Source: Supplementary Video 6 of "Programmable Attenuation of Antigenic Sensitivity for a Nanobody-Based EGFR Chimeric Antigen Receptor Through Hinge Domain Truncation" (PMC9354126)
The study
The authors build CARs that recognise human EGFR, vary the length of the CAR hinge, and test how the T cells carrying them act on tumour cells and on healthy cells that express EGFR.

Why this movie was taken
It is the control without a CAR for a triple co-culture in a 96-well plate. Human donor T cells that went through a mock transduction with no lentiviral vector are mixed with SKOV3 ovarian tumour cells and unmodified healthy-donor human dermal fibroblasts (HDF), about 1:1:1. Red is nuclear mKate2, carried only by SKOV3; HDF and these T cells are unlabelled and seen only in the transmitted-light image. The green channel is for GFP in CAR-T cells, which these T cells lack; the paper does not explain the diffuse green. One IncuCyte field, 1.75 x 1.29 mm, scale bar 400 µm. Printed clock 0 to 6 d; the caption says every 2 h, but about 38 frames suggests roughly 4 h per frame.

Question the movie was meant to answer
When T cells without a CAR are present, what happens over days to the number and appearance of the tumour cells and the fibroblasts?

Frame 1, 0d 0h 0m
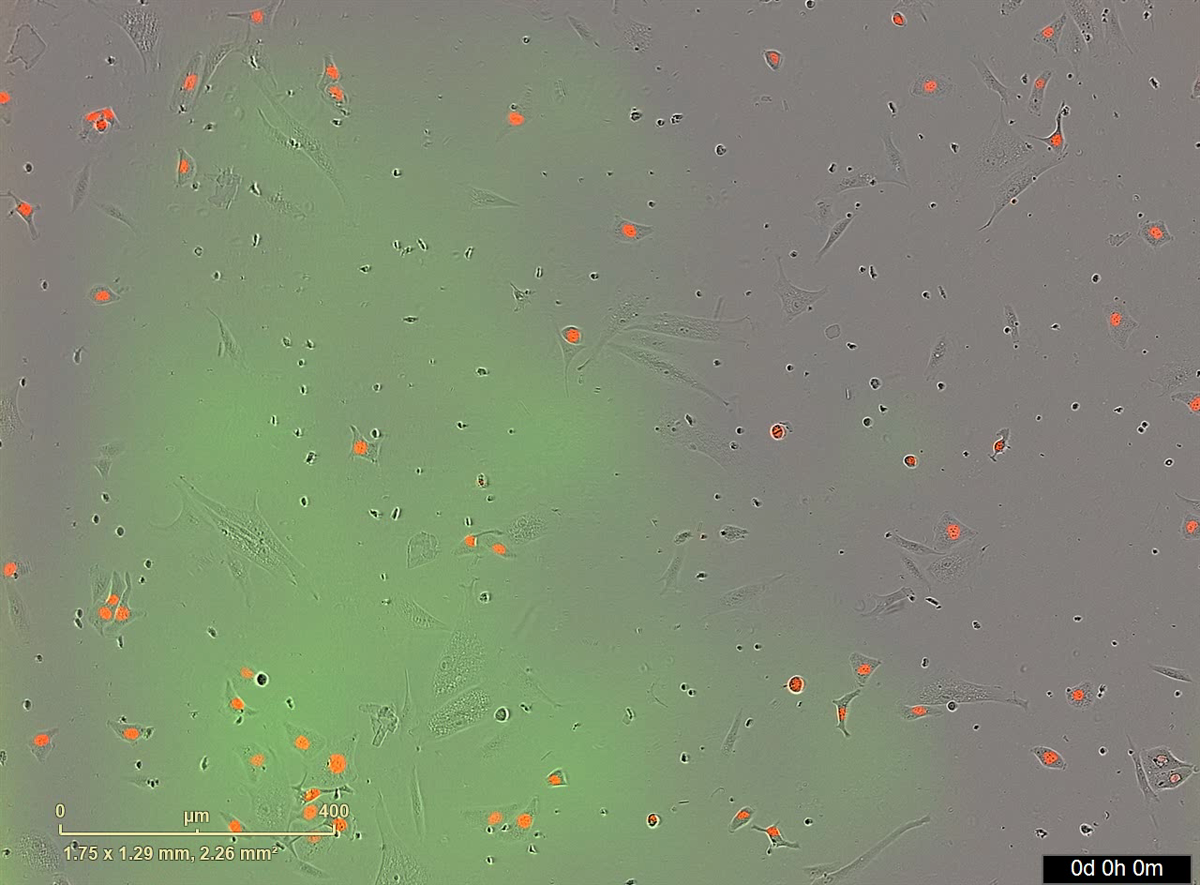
Three human cell types share this well, and the question is what T cells do to tumour cells and fibroblasts when they lack a CAR. SKOV3 ovarian tumour cells carry mKate2 in their nuclei, so their growth or loss can be followed directly. The larger, elongated, flat unlabelled cells are mostly dermal fibroblasts. Both targets are known to express EGFR, which a matching CAR would use to trigger perforin and granzyme killing. These mock-transduced T cells have only their native receptors, so antigen-independent or donor-mismatch (allogeneic) responses are the main ways they could attack.

At the start the culture is sparse, with ample bare surface for growth. Several dozen SKOV3 cells are attached, mostly spread into polygons or short spindles with intact nuclei. At least one appears to be dividing already: it has rounded up, mKate2 fills the cell, and a dark bar crosses it, as expected when the nuclear envelope opens and the metaphase chromosomes exclude the protein. Fibroblasts lie stretched and well adhered between them. The small, compact refractile bodies are probably mostly T cells, scattered singly or in pairs; they neither swarm onto tumour cells nor form the large clusters typical of activated T cells. The diffuse green haze follows no cell outlines, so it does not indicate CAR expression.

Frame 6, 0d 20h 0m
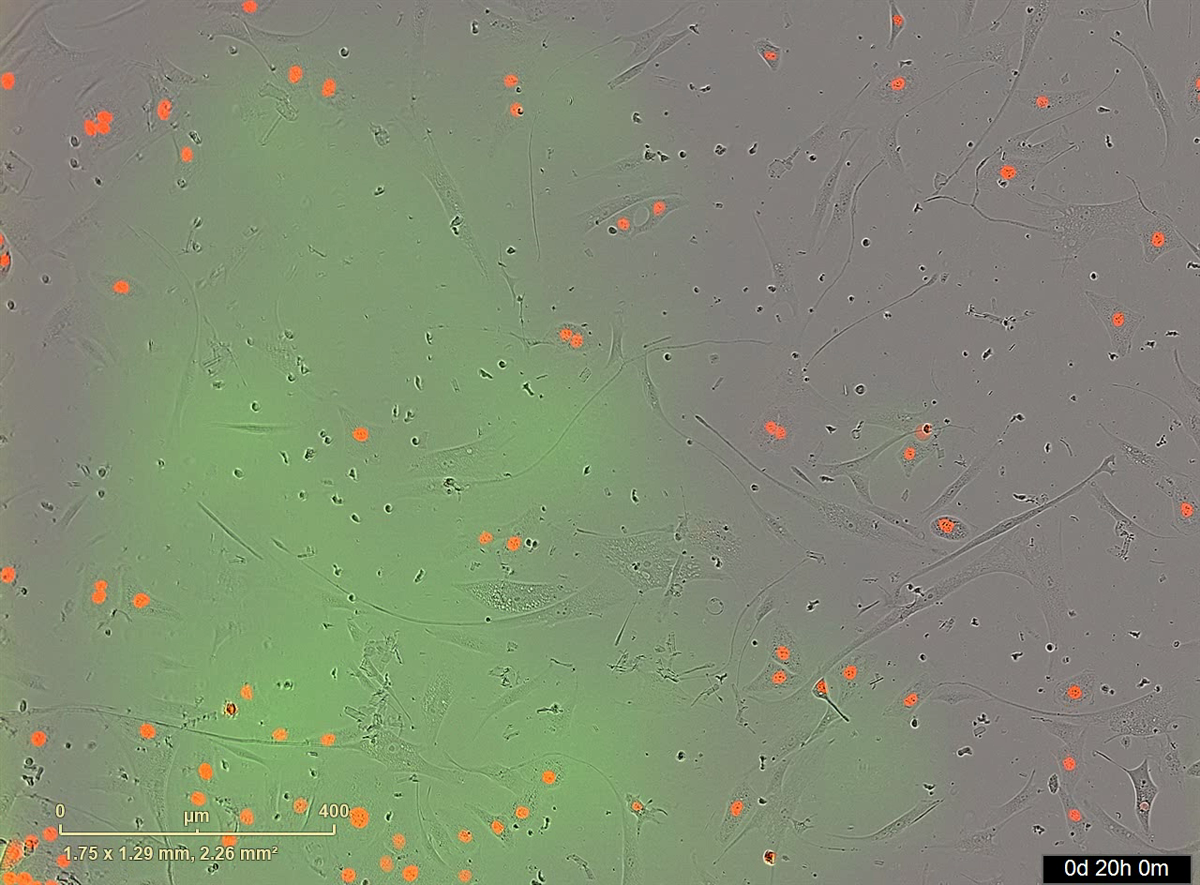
SKOV3 cells are cycling normally alongside the CAR-less T cells. The cell read as metaphase at the start is confirmed: by 4 h it has become two mKate2-positive daughters, which remain a close pair at 20 h. At least two others, one near the centre and one toward the lower right, round up at 12 h and appear as paired nuclei by 16 h. The mKate2-positive population grows only modestly, fitting roughly one round of division in a fraction of the cells, with some probably migrating across the field edge. Most tumour cells also flatten, as expected while adhesions mature after plating.

Fibroblasts remain attached and migrate through the gaps, many drawn out into very long, thin processes; this is probably ordinary spreading and polarised migration on open surface, not retraction from injury. T cells stay small and scattered, without swarming or large activation clusters. One or two compact, dark mKate2-positive cells may be dying, but such isolated cases could be background death, so there is no sign of widespread killing.

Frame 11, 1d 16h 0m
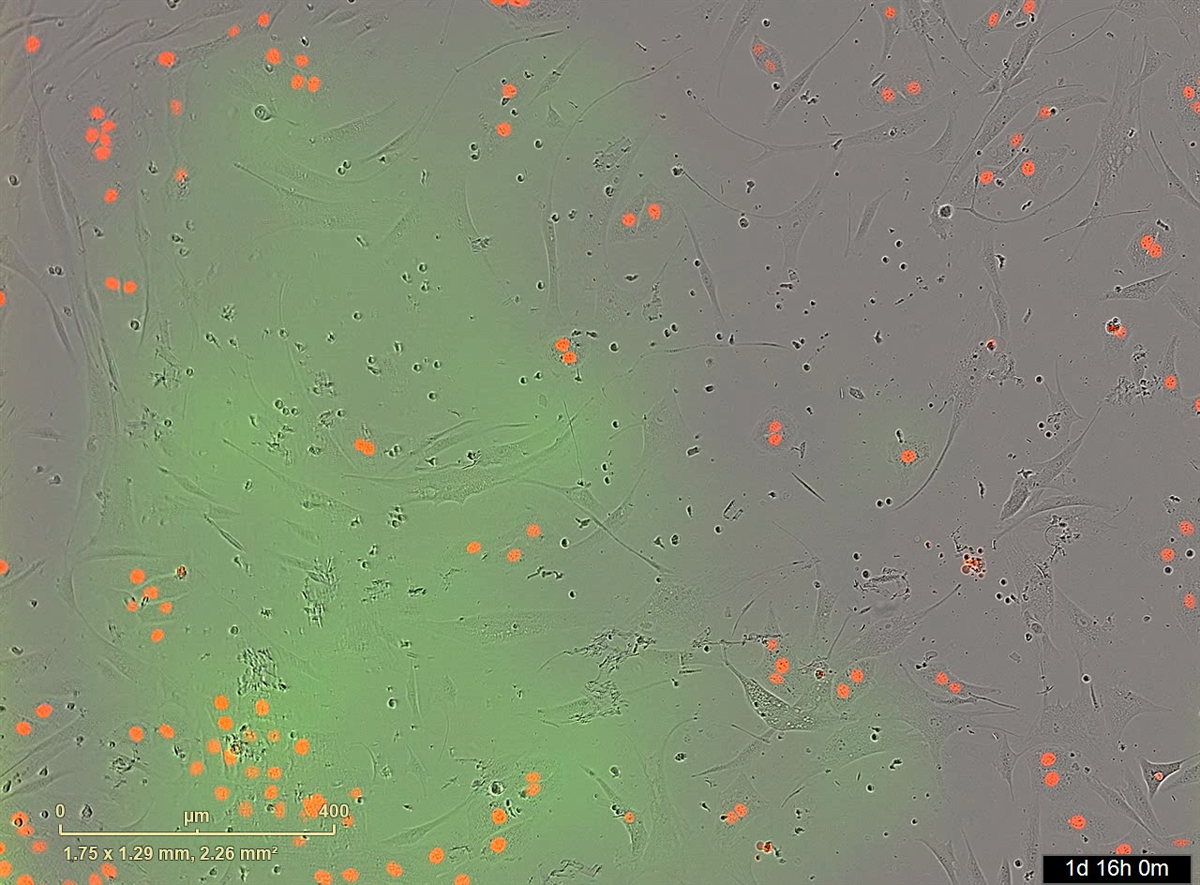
SKOV3 proliferation has sped up, as expected once cells recover from plating. mKate2-positive nuclei rise by about half, and the tumour cells near the lower left now form a loose colony of about twenty. Division accounts for much of this: at 1d 0h a lone cell in the left half has become two daughters still joined by a thin bridge, and a cell near the right edge rounds up, then is a pair by 1d 4h. Daughters stay close, so colonies emerge from clones, though migration may add cells.

One division fails. A lower-left SKOV3 cell whose nucleus is already about twice the usual area breaks into parallel mKate2 bands and small satellites at 1d 8h, then re-forms one lobed nucleus by 1d 12h, so it probably separated chromosomes badly and never split, leaving a polyploid cell.

Some tumour cells die. A spindle-shaped cell fragments by 1d 0h, and a well-spread one rounds by 1d 4h and is a cluster of mKate2-positive bodies by 1d 8h, suggesting apoptosis. No T-cell swarm surrounds either, although a single-cell hit cannot be excluded.

Fibroblasts remain spread, and some align along the left edge. T cells stay dispersed; the irregular patches look like debris gathered by moving cells, not activation clusters.

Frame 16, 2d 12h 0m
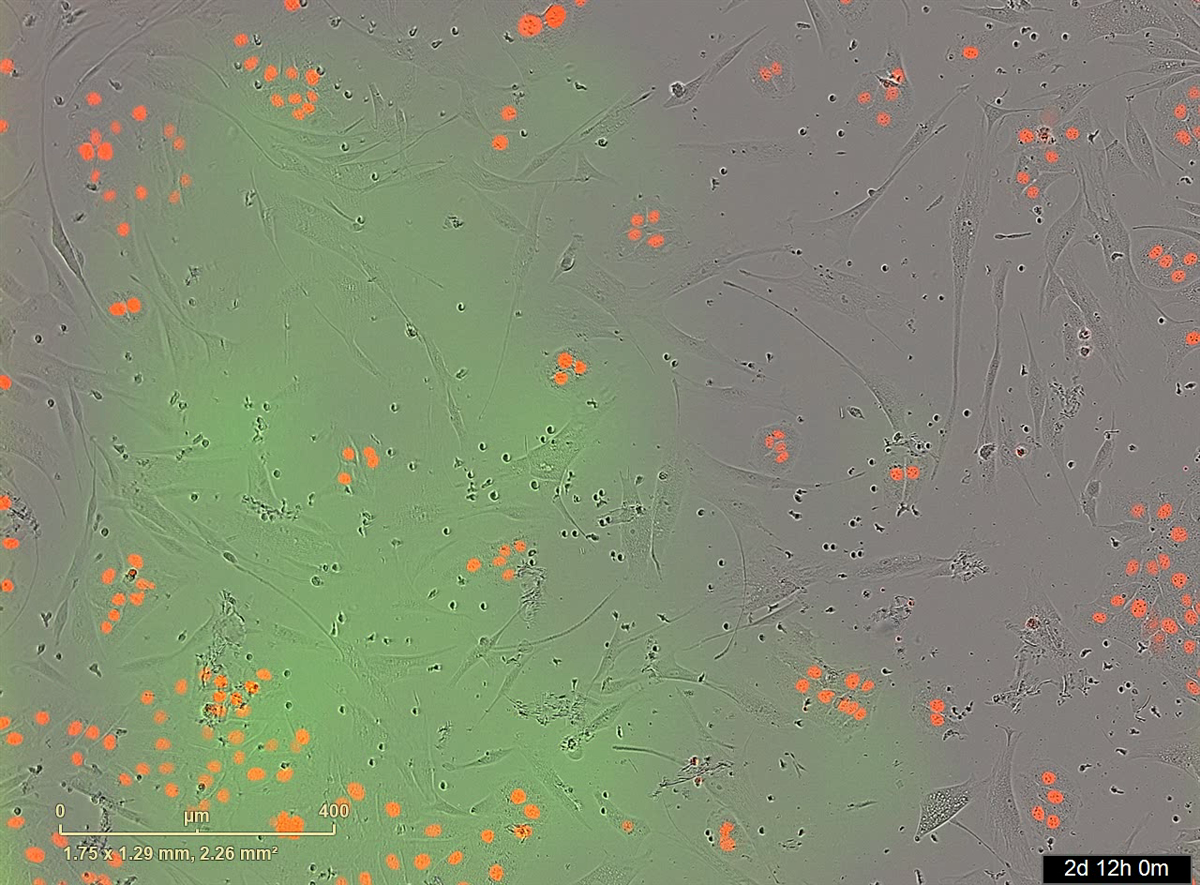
SKOV3 cells are now dividing steadily and clonally, and the CAR-less T cells are not visibly holding them back. mKate2-positive nuclei again rise by about half or more. In one adjacent pair near the upper right, both cells are rounded at 2d 0h and have become four nuclei by 2d 4h, as expected if sisters keep nearly synchronous cycles. The single cell right of centre is a pair by 2d 0h. The colony at the right edge grows from three nuclei to well over a dozen, too fast for division alone, so cells probably also migrated in from outside the field.

Fibroblasts stay spread and motile, keeping the spaces between colonies. Remnants of the SKOV3 cell that fragmented earlier appear to travel with an elongated unlabelled cell, probably a fibroblast, which supports debris gathering; engulfment is possible but unproven. T cells remain small and dispersed, with no obvious expansion or swarming, so any allogeneic response is too weak to show.

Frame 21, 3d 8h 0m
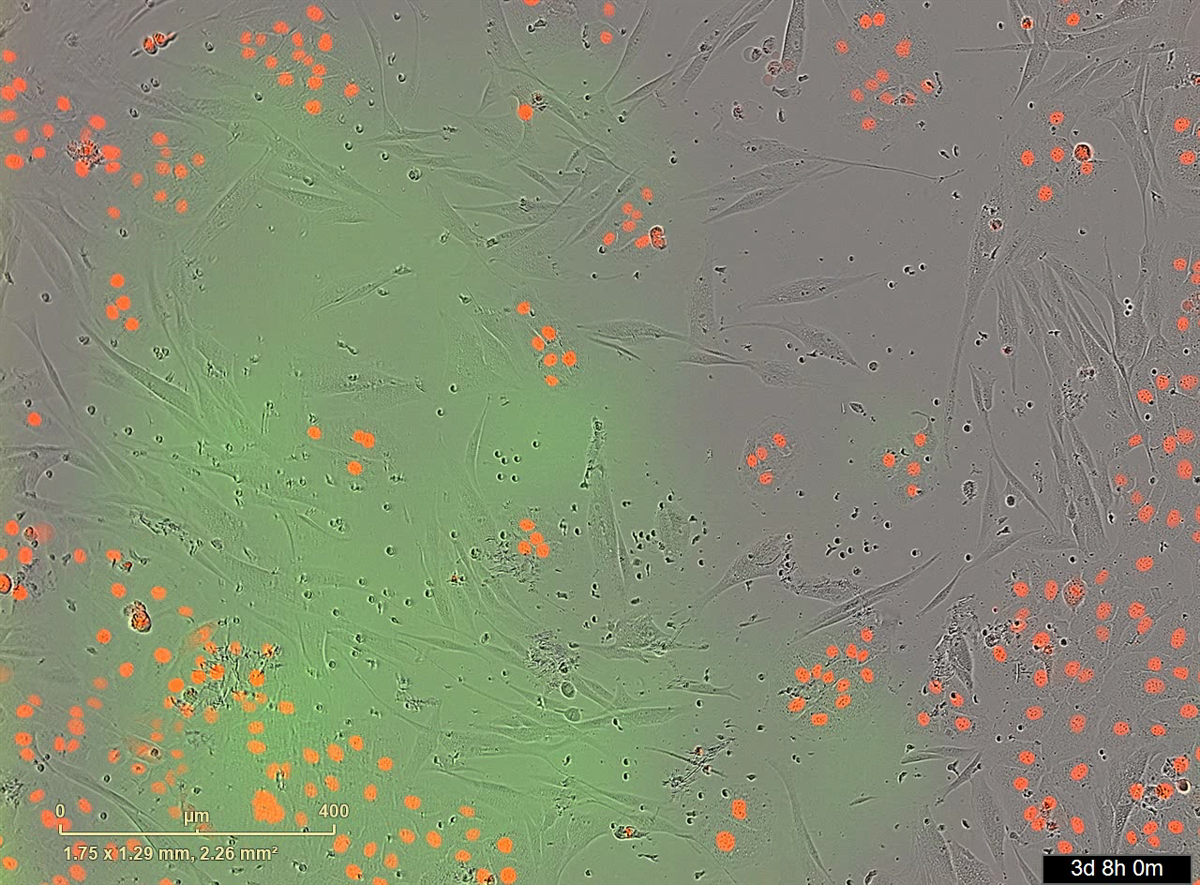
SKOV3 expansion continues in the presence of the CAR-less T cells, with mKate2-positive nuclei up by roughly half again. The right-hand colony advances inward as a loose sheet, more than doubling in 20 h, so cells probably also enter from beyond the field while it merges with a small neighbouring clone. Right of centre, a pair becomes four nuclei by 3d 0h.

Not every division succeeds. The giant lower-left SKOV3 cell, whose nucleus was already enlarged and lobed after its failed division at 1d 8h, rounds at 2d 16h but again returns with a single, lumpy nucleus. A second failed mitosis, by slippage or failed cytokinesis, would raise its ploidy further. Several rounded, granular tumour cells are visible; some are probably mitotic, others dying. Losses remain scattered and are outpaced by growth.

Fibroblasts look healthy and more numerous, and increasingly align in parallel streams on the right and left, as they typically do when crowding guides their orientation. T cells stay small and dispersed, without activation clusters; the dark aggregates at the colony edge look like swept-up debris.

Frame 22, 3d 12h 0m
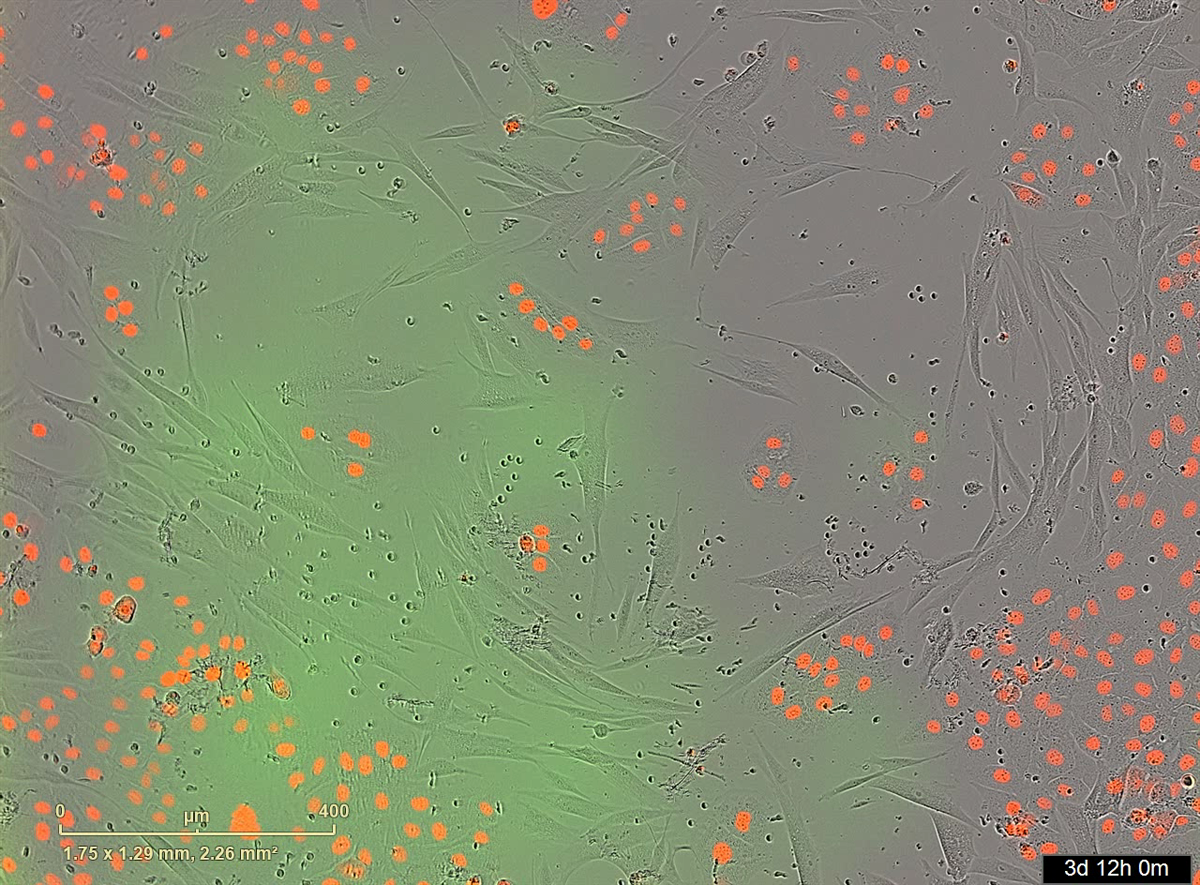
SKOV3 cells keep dividing over these 4 h, and several of the rounded cells noted earlier now look mitotic. In the upper-centre clone, the rounded cell has flattened and the clone gains about one nucleus. Near the upper left, a rounded doublet has given way to two spread cells. In the right-hand colony, a close pair of small nuclei lies where a rounded cell was, probably its daughters. Another cell has rounded up in the small central clone. Other four-cell clones have not divided, so cycles are not synchronous across the field.

One bright tumour cell near the top has shrunk to a compact, granular body and is probably dying, with no T-cell cluster around it.

A six-nucleus clone has rearranged from a cluster into a row without dividing, perhaps guided by neighbouring fibroblasts. Fibroblasts now form a more continuous curved stream ahead of the right-hand colony; debris there is drawn into a strand, consistent with cells pulling it. T cells remain dispersed or loosely grouped.

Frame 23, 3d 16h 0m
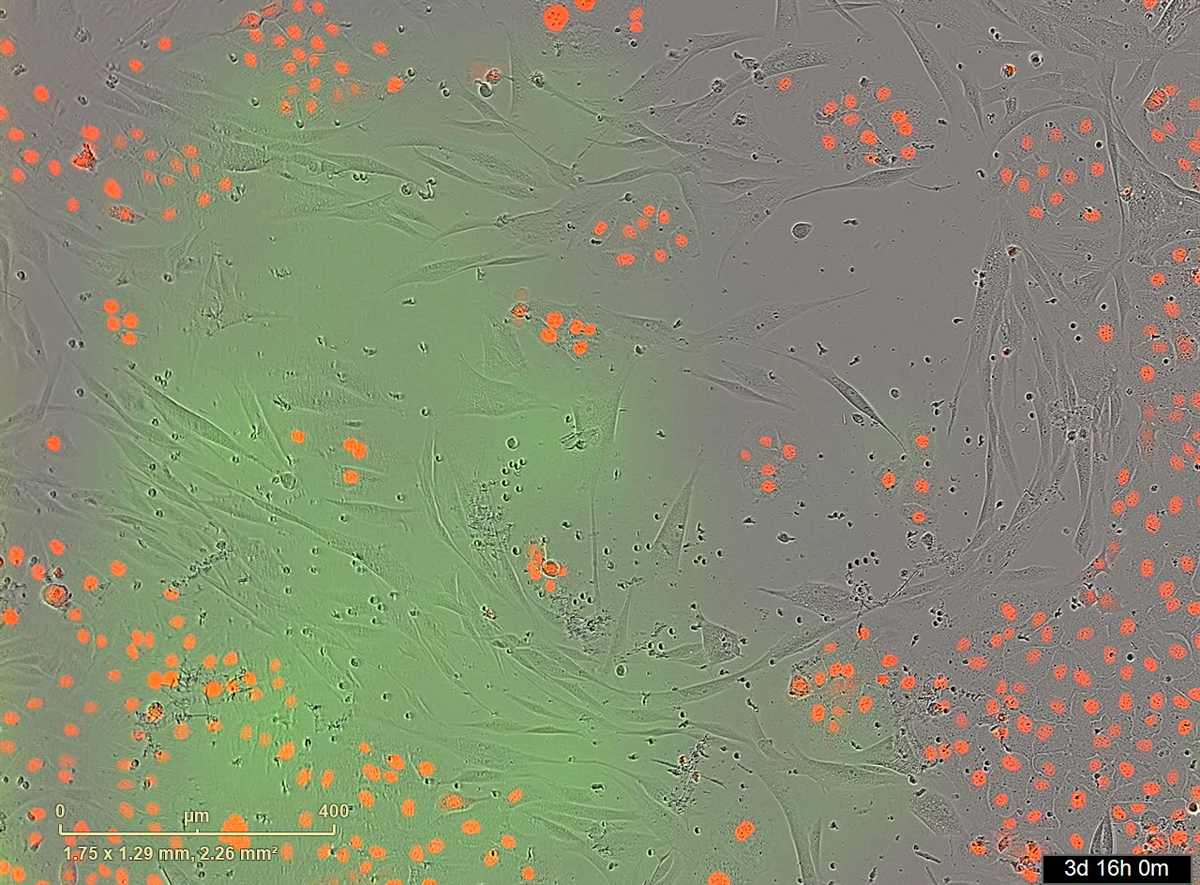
SKOV3 clones are still enlarging and now meeting one another. The right-hand colony advances until its edge reaches the neighbouring clone, with only debris between them, probably swept up by the moving cells. Behind this front, tumour cells pack into a near-continuous sheet with visible borders. The upper-right clone rises from about eight nuclei to about twelve, and the small four-nucleus clone right of centre gains a fifth. Two large rounded lower-left cells are gone from their places, with spread cells nearby, so they probably divided.

The six-nucleus row has contracted back into a cluster, so its alignment was transient. One of its cells is now compact and granular, either mitotic or dying. The shrunken cell near the top has probably shifted, with a hazy mKate2 signal, consistent with death and loosening attachment. An unlabelled round body lies beside it, so T-cell contact cannot be excluded.

Fibroblasts remain spread and bridge the gaps as streams. T cells show no swarming.

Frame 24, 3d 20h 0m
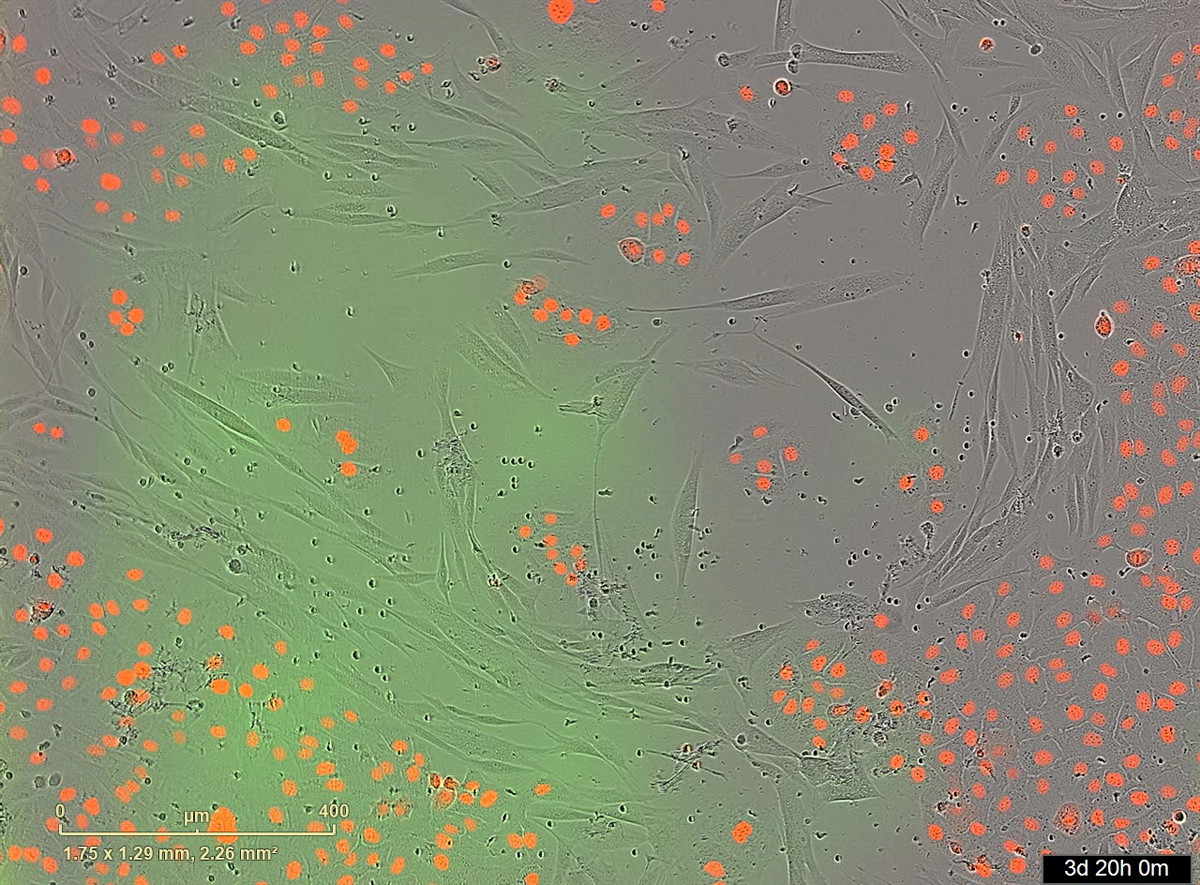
SKOV3 cells keep dividing without restraint from the CAR-less T cells. In the right-hand sheet one cell is caught at metaphase, rounded with a dark bar of chromosomes excluding mKate2, and another has rounded up higher along the edge. In the lower-central clone the rounded cell is gone and about eight nuclei are now spread out, so it probably divided. A lone nucleus near the left edge has given way to a small, close pair, probably its daughters. Several four- and five-nucleus clones have not divided, so growth remains uneven.

The right-hand colony and its neighbouring clone are now essentially one population, with debris trapped at the seam. The six-nucleus cluster has stretched into a row again, so its shape fluctuates; its granular cell remains compact, which favours dying over mitosis.

Fibroblasts remain elongated and intact. Near the centre, loose debris has become a compact clump along fibroblasts, supporting active gathering. T cells remain scattered, without swarming.

